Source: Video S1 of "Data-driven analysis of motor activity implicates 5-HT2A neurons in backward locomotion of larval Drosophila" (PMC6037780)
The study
The authors image calcium in the central nervous system isolated from third-instar Drosophila larvae, which produces motor patterns without sensory feedback, and test whether a pre-trained image-recognition network plus unsupervised clustering can sort the activity into patterns.

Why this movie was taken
It is an example recording used to develop the method. RRa-GAL4 drives GCaMP6f (brighter when calcium rises) in aCC and RP2 motor neurons. (a) Spinning-disc confocal recording, dorsal side up, 3 z planes, 180 ms per volume, played at 5.4x; the clock runs from 0 to 106 s. Scale bar 100 µm. (b) Scrolling plots from -9 s to +9 s around the current time. Top: normalised rise in fluorescence (black 0, white 1) per segment, T2 (top row) to A7 (bottom row), taking the larger of the left and right values. Bottom: label assigned by the method: AT anterior burst (purple), BW backward wave (red), FW forward wave (blue), PT posterior burst (green), QS quiescence (grey), UL unlabelled (white).

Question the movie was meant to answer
How does motor neuron activity vary across segments and over time, and how do the assigned labels compare with it?

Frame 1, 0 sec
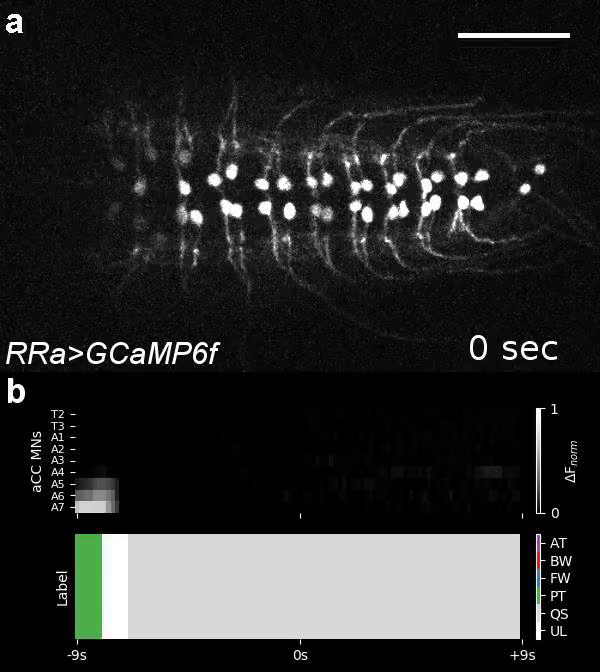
The aCC and RP2 motor neurons sit in segmentally repeated groups on both sides of the ventral nerve cord's midline. Their axons leave laterally and, from the posterior segments, sweep back in the nerves that would reach dorsal body-wall muscles. In an intact larva, premotor circuits recruit these neurons segment by segment: activity travelling from posterior to anterior drives forward crawling, and the reverse drives backward crawling. Here the cord is isolated, so any pattern must come from central circuits without sensory feedback. GCaMP6f reports the calcium that enters as the neurons depolarise and fire, and the experiment asks whether its distribution across T2 to A7 can be sorted automatically into waves, bursts and rest.

The network is now at rest. The cell bodies still glow, but this is probably resting reporter fluorescence, since the normalised rise is near zero in every segment and the method labels this moment quiescence. A posterior burst has recently ended: A7 was strongest, A6 and A5 weaker, and the activity faded by about 7 s ago without travelling into the anterior segments in the visible window. A short unlabelled stretch covers its decay. The plot, which runs 9 s ahead, shows only faint flickers, mostly in A3 to A6, too weak and uncoordinated to count as a wave.

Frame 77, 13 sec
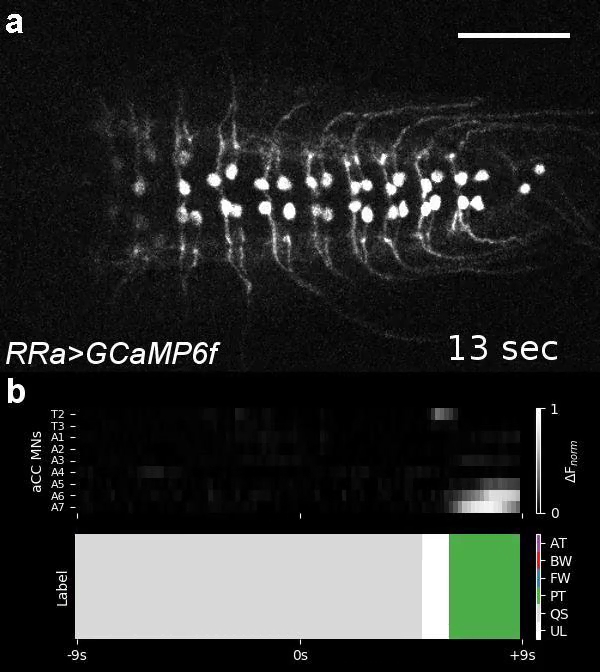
The motor network stays at rest throughout this interval. No segment shows a sustained calcium rise, the cell bodies hold their glow, and the method keeps the quiescence label. The weak A4 flicker passed around 7 s without recruiting its neighbours, so whatever drove it, if it was more than noise, did not spread. Rest will have lasted about 25 s, although the motor neurons remain excitable.

The look-ahead plot shows how it ends. At about 18.5 s T2 rises moderately for under a second, and as it fades A7 climbs steeply, followed by A6 and more weakly A5. This staggered recruitment suggests that central premotor circuits pass excitation forward from the tail, where the last burst was also strongest. The method leaves the T2 event unlabelled and calls the rise a posterior burst. T2 may be coupled to the posterior onset, but one pairing could be chance. Whether activity spreads beyond A5 as a forward wave is not yet visible.

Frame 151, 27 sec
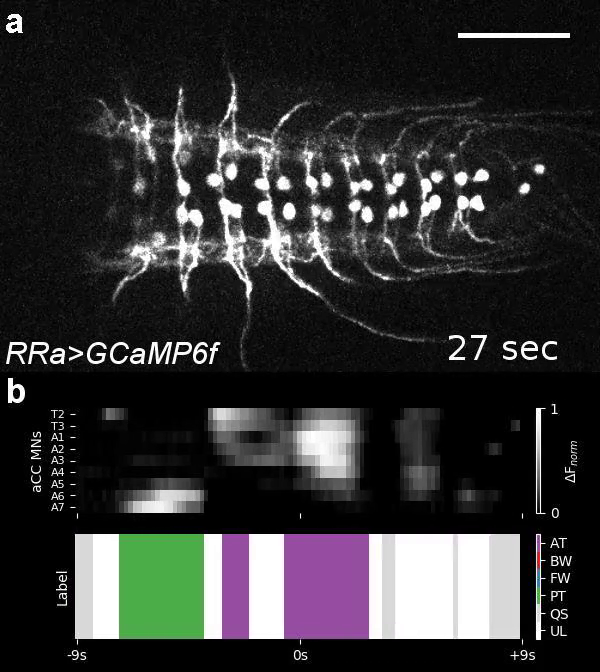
The motor network has switched from its tail to its front. A T2 pulse on both sides at 18.7 s comes about 0.6 s before A7 ignites; A7 and then A6 fire strongly on both sides, A5 joins only weakly and the excitation stops there, so the posterior burst did not become a forward wave. It ends at about 23 s, and T2 and T3 rise almost at once. This close handover could reflect inhibition or competition between the two ends, or a shared drive; one sequence cannot say which.

The anterior activity is lopsided. T2 and T3 rise on both sides but more on one, A1 rises and then dips, and A2 and A3 climb on that side only, their partners staying at rest until about 26.4 s. Known larval patterns include such asymmetric thoracic and anterior abdominal activity, likened to head sweeps and turning (PMC4637366, PMC9018013), so this may be a turn-like event. From about 26.3 s a stronger surge begins and the lagging side joins, turning the event into a bilateral burst. The plot hides the imbalance by taking the larger side. The A1 dip is left unlabelled although T2 to A3 never fall silent together.

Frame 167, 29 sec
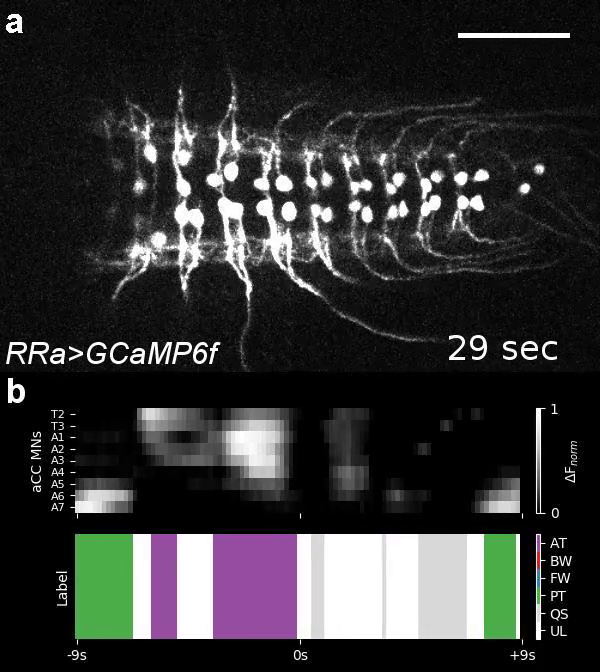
The anterior burst peaks at about 28.4 s and then shuts down unequally on the two sides. Recruitment was staggered, with A1 and A2 rising before A3 and A4, and A5 and A6 weaker. The side that joined late loses its neurite calcium steeply from about 28.8 s, from T2 to A5 nearly together, which fits inhibition or loss of a shared drive better than a wave passing along the cord. On the other side T2 to A2 lose only a modest part of their signal by 29.6 s, so drive there probably continues or stops later. A7 is barely recruited.

The plotted rise falls to zero by about 29.4 s, earlier than the neurites suggest. It behaves as if each value were compared with the mean of the preceding three or four seconds, so prolonged firing fades from the plot; a dark stretch after a strong event is therefore not proof of silence. Some thoracic cell bodies are brighter than at 27 s and stay bright, as expected if somata gain and clear calcium more slowly. The anterior label ends at 29.6 s, close to the end of the plotted rise.

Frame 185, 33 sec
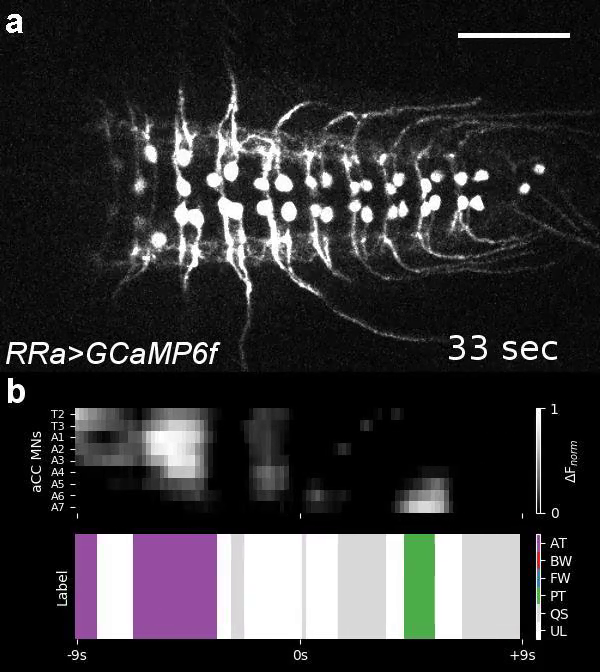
The front half of the network fires a second full anterior burst about 3 s after the first. Neurites from T2 to A2 begin to rise again at about 30.3 s on both sides and peak near 31.5 s at roughly 90 to 100% of their level in the first burst. A3 to A5 join nearly together, but more strongly on one side, where A4 and A5 exceed their earlier peak by about a quarter; on the other side they reach only two thirds to three quarters of it. The near-simultaneous rise across segments makes this a block co-activation, not a wave, and the repeat after 3 s suggests that the drive to the front is rhythmic. The extra recruitment of A4 and A5 on one side shows that the half-circuits can be driven unequally, although the thorax is bilateral.

The side that had shut down most deeply shows the clearest new rise, which can look like a one-sided event. The plot shows only a weak rise, because it compares the burst with calcium left from the one before, and the method leaves the event unlabelled. By 32.5 s the burst is ending, but neurites remain well above rest.

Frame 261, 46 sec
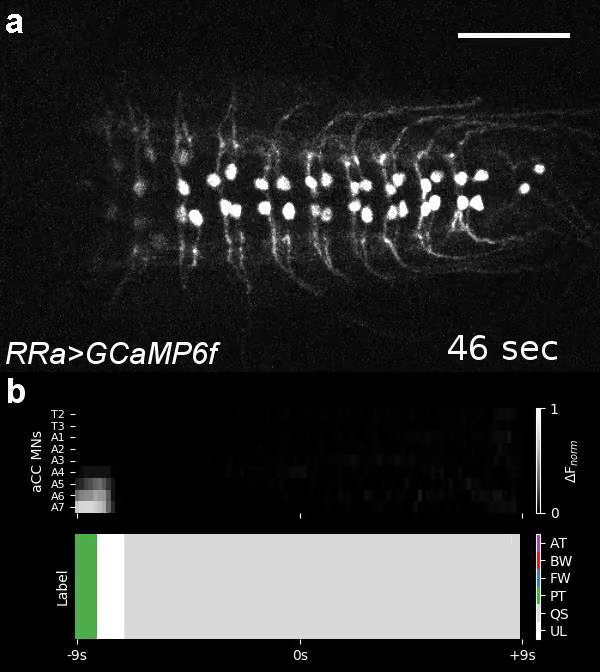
The network carries a quick forward-ordered wave before its tail fires and it goes to rest. A6 and A7 rise slightly at about 33.4 s on both sides, then A3 peaks near 33.9 s, A2 near 34.4 s, A1 near 34.7 s, T3 at 35.3 s and T2 near 35.7 s, roughly 0.45 s per segment from A3 forward. A2 and T3 respond clearly on both sides, while A4 and A5 are weak, so the start is less certain. The wave rides on calcium left by the anterior bursts, so the plot reduces it to isolated squares in A6, A2, T3 and T2, and the method labels its passage from A2 to T2 as quiescence.

At about 36.4 s A7 ignites on both sides. T2 to A2 give a small pulse on one side at the same moment, which supports a link between thorax and tail onset. A6 and A5 follow A7, A4 joins faintly, and all are off by about 39 s, so this posterior burst stalls. The posterior label ends before A5 does. No anterior burst follows, so tail firing does not obligatorily trigger the front. The remaining neurite calcium clears and the cord is quiescent to 46 s.

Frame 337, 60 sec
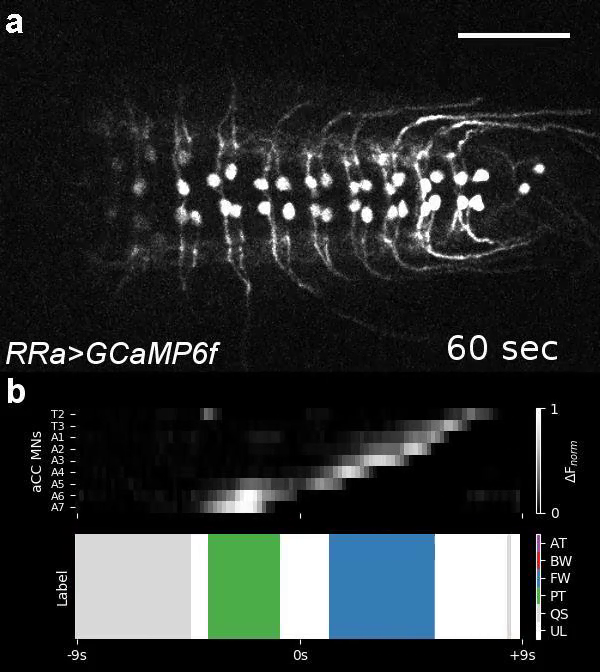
The posterior circuit has ended about 17 s of rest, and this time its burst begins to hand excitation forward. A7 starts to rise on both sides at about 55.8 s, and T2 gives a half-second pulse on both sides at the same moment. The same pairing attended the bursts near 19 and 36 s, so thorax and tail onset are probably coupled, perhaps by a common start signal. A6 follows A7, and A5 joins at a moderate level, more on one side.

Unlike the earlier bursts, shut-off is staggered. A7 declines from its peak near 57.8 s, while A6 neurites hold most of their signal until about 59.5 s and A5 stays near half of its later strength before climbing again by 60 s. The dip in A5 on the plot is therefore largely its moving reference, and the neurites show activity held at the A6 to A5 boundary rather than a stop and restart. Leftover calcium may add to the brightness, but simple clearance would not give A6 a plateau or A5 a new rise. Why this burst is not cut off is unclear; perhaps A5 reached a recruitment threshold. The posterior label ends at 59.3 s, before A6 and A5 have finished.

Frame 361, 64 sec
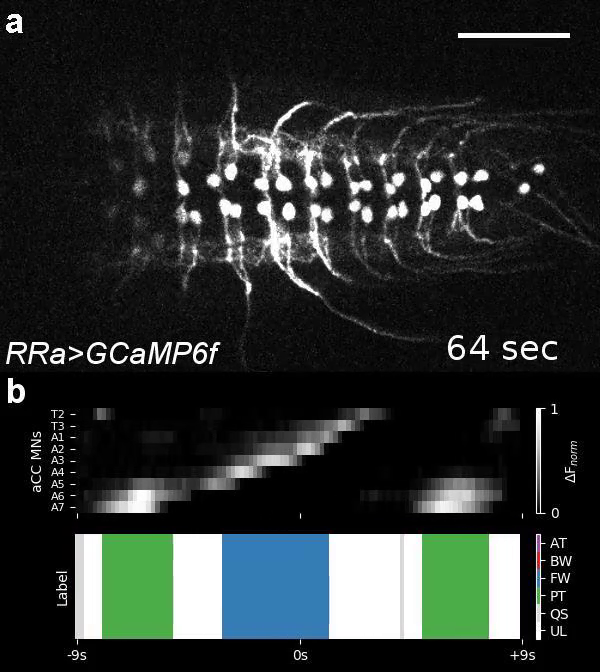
The motor network is carrying a forward wave: excitation has moved from A5, which peaks at about 60.8 s, through A4 at 61.9 s and A3 at 63.2 s into A2, a little over a second per segment. Each segment starts while the one behind is still active and drops out as more anterior ones rise, so only two or three fire strongly at once. Bright axons and neuropil shift the same way, to the anterior abdomen, while posterior nerves dim. Both sides are recruited, although one side leads in A5.

This order needs no sensory feedback here. In other larval work, premotor excitation travels with a forward wave, some inhibitory neurons fire just ahead of the motor neurons and may keep the next segment relaxed (PMC4829418), and others fire several segments behind and are placed to end firing (PMC4559423). The overlap and ordered shut-off fit such a scheme, but motor neuron calcium cannot identify the neurons responsible. The forward-wave label begins at about 61.2 s, when A4 is already active, so it misses the A5 step that links the wave to the posterior burst.

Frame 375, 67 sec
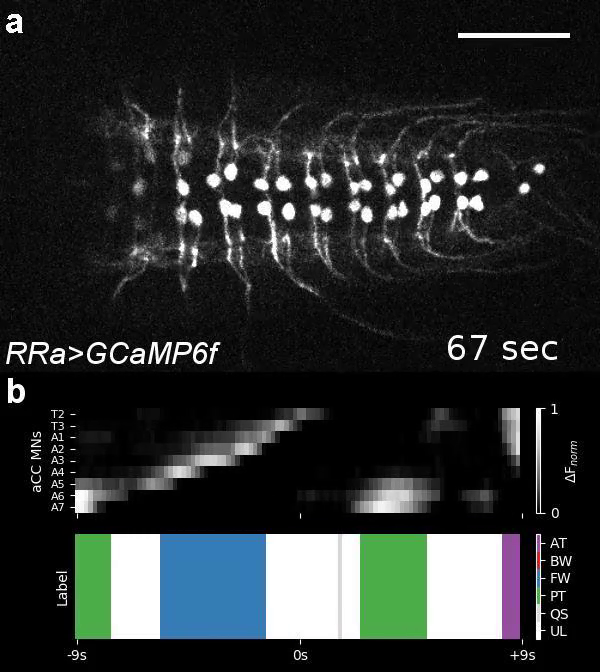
The forward wave finishes its run through the front of the cord. A2, A1, T3 and T2 peak in turn at about 64.5, 65.3, 66.0 and 66.8 s, roughly 0.75 s per segment against a little over a second in mid-abdomen. The bright neurites move the same way, from anterior abdomen at 64 s to the most anterior thoracic roots on both sides at 67 s, while those behind dim. Faster steps could reflect stronger coupling or less inhibition to overcome anteriorly. T3 and T2 reach lower levels than in the anterior bursts, so the wave recruits the thorax only moderately.

The forward label stops at 65.5 s, about 1.4 s before T2 peaks, so the method truncates one continuous event and leaves its thoracic arrival unlabelled. The tail is still at rest as T2 peaks: A7 neurites show no rise, and A6 hardly any. The network has therefore completed an uninterrupted sequence from A7 to T2, which took about 11 s from A7's first rise.

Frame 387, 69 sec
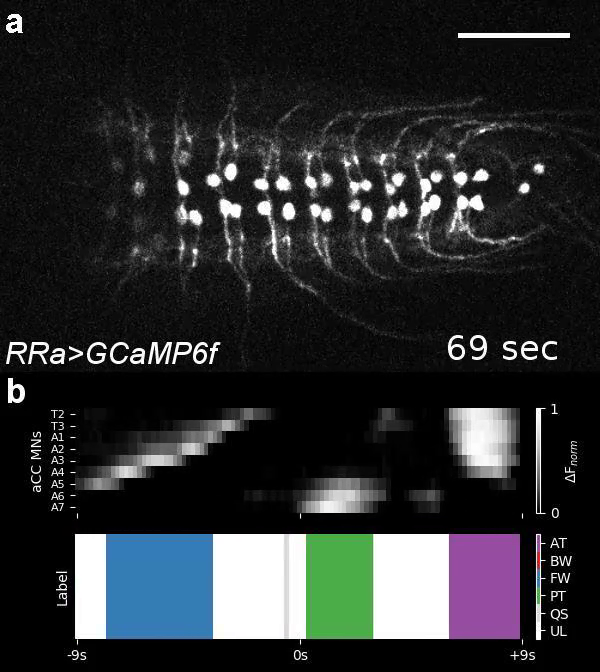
The motor network switches from front to tail, with a one-sided thoracic pulse between. As the forward wave ends, T2 and T3 on one side fade by about 68 s, but on the other side T2 holds and T3 rises again, with a peak near 67.5 s and weaker A1 activity. This second pulse ends at about 68.3 s, and A7 ignites on both sides at about 68.6 s. Thoracic activity again comes just before or with the start of tail firing, as near 19, 36 and 56 s, so the coupling looks consistent although here it is one-sided. The pulse may reflect turn-like drive to one half of the thorax, or a signal that helps restart the tail; the timing alone cannot choose.

The posterior nerves are clearly bright by 69 s on both sides, within a few tenths of a second of the plotted A7 rise, so no real lead of axon over plotted signal needs explaining. The plot shows the one-sided thoracic pulse only as a tail on T2, and the method calls a 0.2 s sliver of this handover quiescence. The posterior label starts at 69.3 s, after A7 is already climbing.

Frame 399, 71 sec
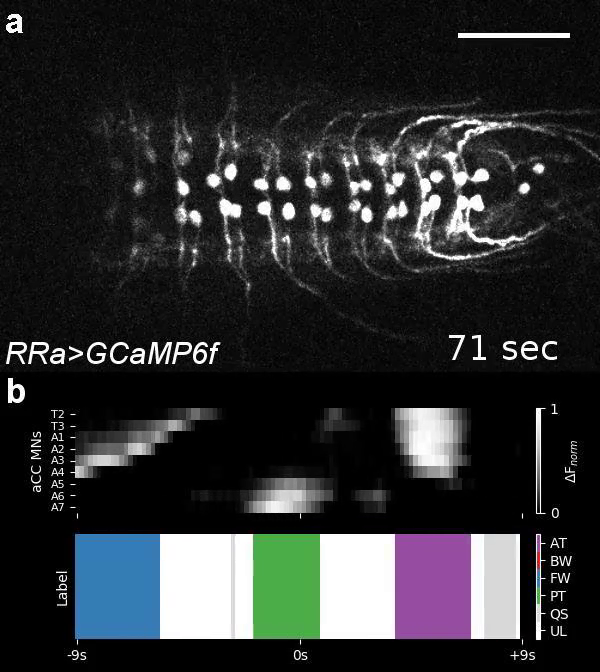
The posterior burst reaches its peak as excitation creeps forward along the tail. A7 leads and A6 follows within about half a second to a second, both on the two sides, and A5 rises to only a moderate level. A4 is faintly recruited, so the burst stalls around A5 and A4. By 71 s the A7 and A6 nerves are bright on both sides, but A5 is nearly twice as strong on one side. Uneven recruitment there may help explain why this burst does not become a wave, but that is a guess. Neurites farther forward stay dim.

The plotted A7 rise is already declining, yet A7 neurites are still at their peak at 71 s. The plotted value fades because it is judged against the preceding few seconds, so A7 and A6 are firing together in a sustained burst rather than handing over from one to the next. Without a shut-off behind the leading edge, the pattern lacks the feature that marked the forward wave and is better described as a growing block of active tail segments.

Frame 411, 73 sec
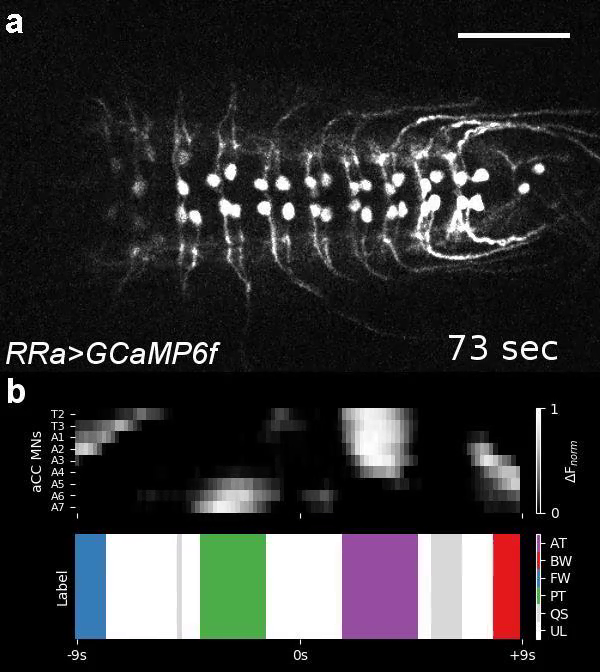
The tail pauses only briefly and then refires. A7 and A6 neurites keep most of their calcium until about 72.2 s, drop for roughly 0.4 s, and are climbing again on both sides by 73 s. A new rise in A7, A6 and, on one side, A5 means renewed firing rather than slow clearance of old calcium. T3 and T2 rise weakly on one side from about 71.8 to 73.4 s, spanning the pause, while their partners stay at rest. This is the same side that pulsed before the tail ignited at 68.6 s, so a thoracic pulse again accompanies tail onset.

The overlap argues against strict mutual exclusion between the two ends, although inhibition could still limit how strongly they fire together. The thoracic pulse might interrupt the tail briefly and then help restart it, or both might follow a common source. The plot falls to zero for A7 and A6 near 72.5 s although their neurites never return to rest, and the posterior label ends at 71.9 s. The method leaves both the thoracic pulse and the start of the second tail burst unlabelled.

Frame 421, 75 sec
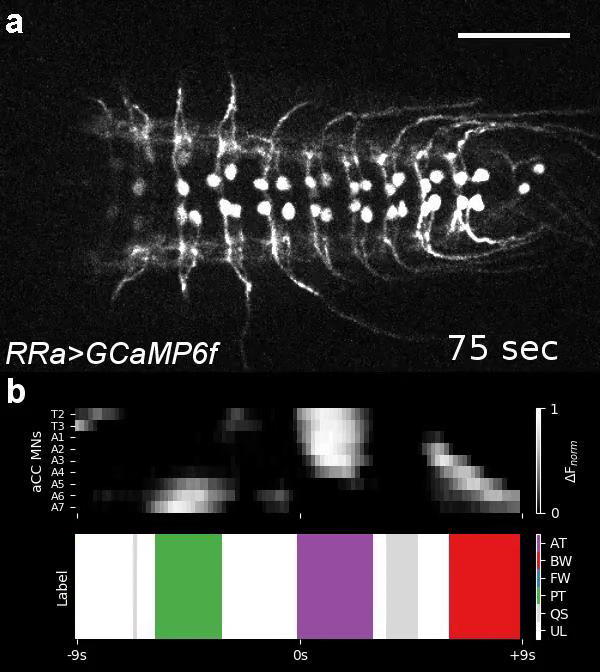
The tail completes a second strong posterior burst and hands over sharply to the front. A7 and A6 neurites peak on both sides at about 74.1 s, A7 at over 90% of its level in the burst before and A6 slightly above it, with A5 moderate on one side. They begin to fall at about 74.3 s, and the thoracic roots ignite at about 74.6 s. By 75 s the thoracic nerves, the next nerves back to about A1, and neuropil along both edges of the cord are bright on both sides. A bilateral rise within about half a second fits shared drive to several segments better than slow passing from segment to segment.

The front starts as the tail stops, as it did near 23 s, so the two ends may inhibit each other or share a source that switches target. The second tail burst also shows that the posterior circuit can fire twice within about 6 s without launching a forward wave. The plot shows it only as a small A6 and A7 flicker, because its reference includes the first burst, and the method gives it no label. The anterior label starts with the new calcium rise.

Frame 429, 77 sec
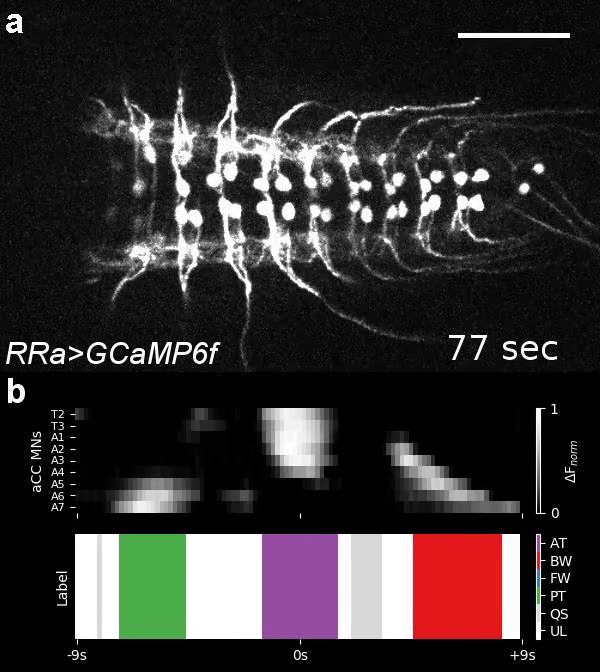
The anterior burst nears its peak, with T2 to A3 firing together and A4 joining about half a second later at lower strength. Axons and neuropil brighten on both sides from the thorax into the anterior abdomen, and some thoracic cell bodies follow. A4 responds about twice as strongly on one side, and the long axons run bright one or two nerves farther back there, so shared drive probably does not end at the same segment in each half. The nearly common onset across T2 to A2 points to one drive reaching a block of segments, with its posterior border set gradually, rather than a travelling wave.

Posterior nerves dim steadily while the front fires. A7 calcium falls to about half within roughly 0.8 s of the tail's shut-off and is near rest by 76.4 s. That rate also gives a yardstick for clearance in this preparation: neurites that stay bright for much longer than a second or so are probably still being driven. The anterior label covers this part of the burst well.

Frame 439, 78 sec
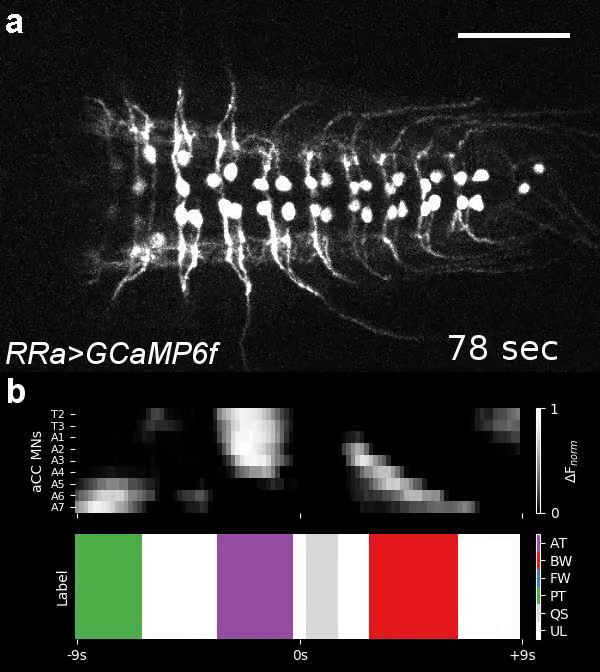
The anterior burst does not switch off as a block; it shrinks toward the thorax. From about 77 s A4, A3 and A2 neurites fall steeply on one side, to near rest in A4 and A3 by 78.2 s, and A1 loses more than half. On the other side A1 to A3 fall more slowly. T2 and T3 drop only slightly after their peak and then hold a steady level on both sides, about three quarters of maximum. Calcium left by an ended burst would keep decaying, as the tail's did after 74.4 s, so the thoracic segments are probably still firing at 78 s. The abdominal share of the drive has been withdrawn, or inhibited, first.

The plot makes all of T2 to A3 end together at about 78 s, because sustained firing is absorbed into its moving reference. The label ends with the plotted rise, so the method treats as over an event that continues in the thorax. One thoracic cell body becomes more visible, consistent with slower somatic calcium.

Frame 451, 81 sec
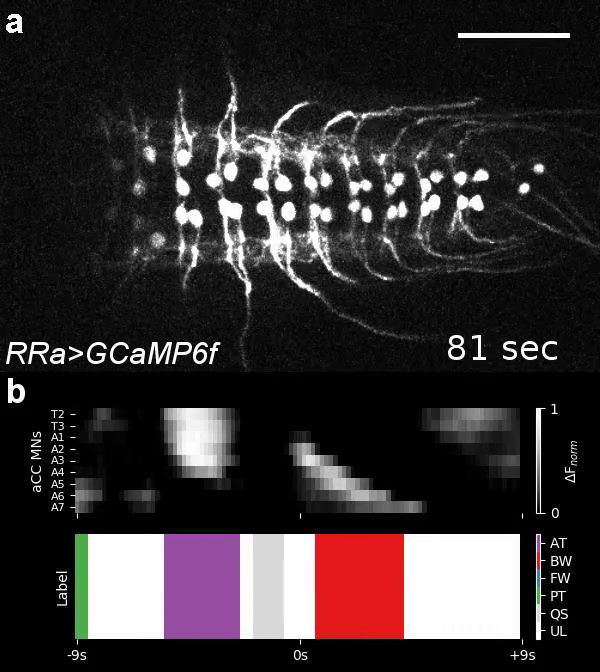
The backward wave grows out of the thoracic end of the anterior burst. T2 neurites hold their level until about 78.6 s and then fall together on both sides. T3 outlasts them, with one side nearly steady until about 79.5 s. A1, never back at rest, surges again from about 79.2 s, A2 climbs on both sides to near its peak by 80.3 s, and A3 follows from about 79.7 s. The order of shut-off and of renewed firing therefore runs from T2 toward the tail. In other preparations backward waves also normally start in thoracic segments (PMC4637366). The thorax may supply the starting drive by staying active until the abdomen is ready to fire again, though whether it causes the wave cannot be read from motor neurons alone.

The plot shows about 2 s of darkness followed by a start in A2, because the thoracic activity no longer exceeds its recent mean. The method calls 78.6 to 79.8 s quiescence, although T3 and A1 are well above rest throughout. The most posterior segments rise very slightly on one side.

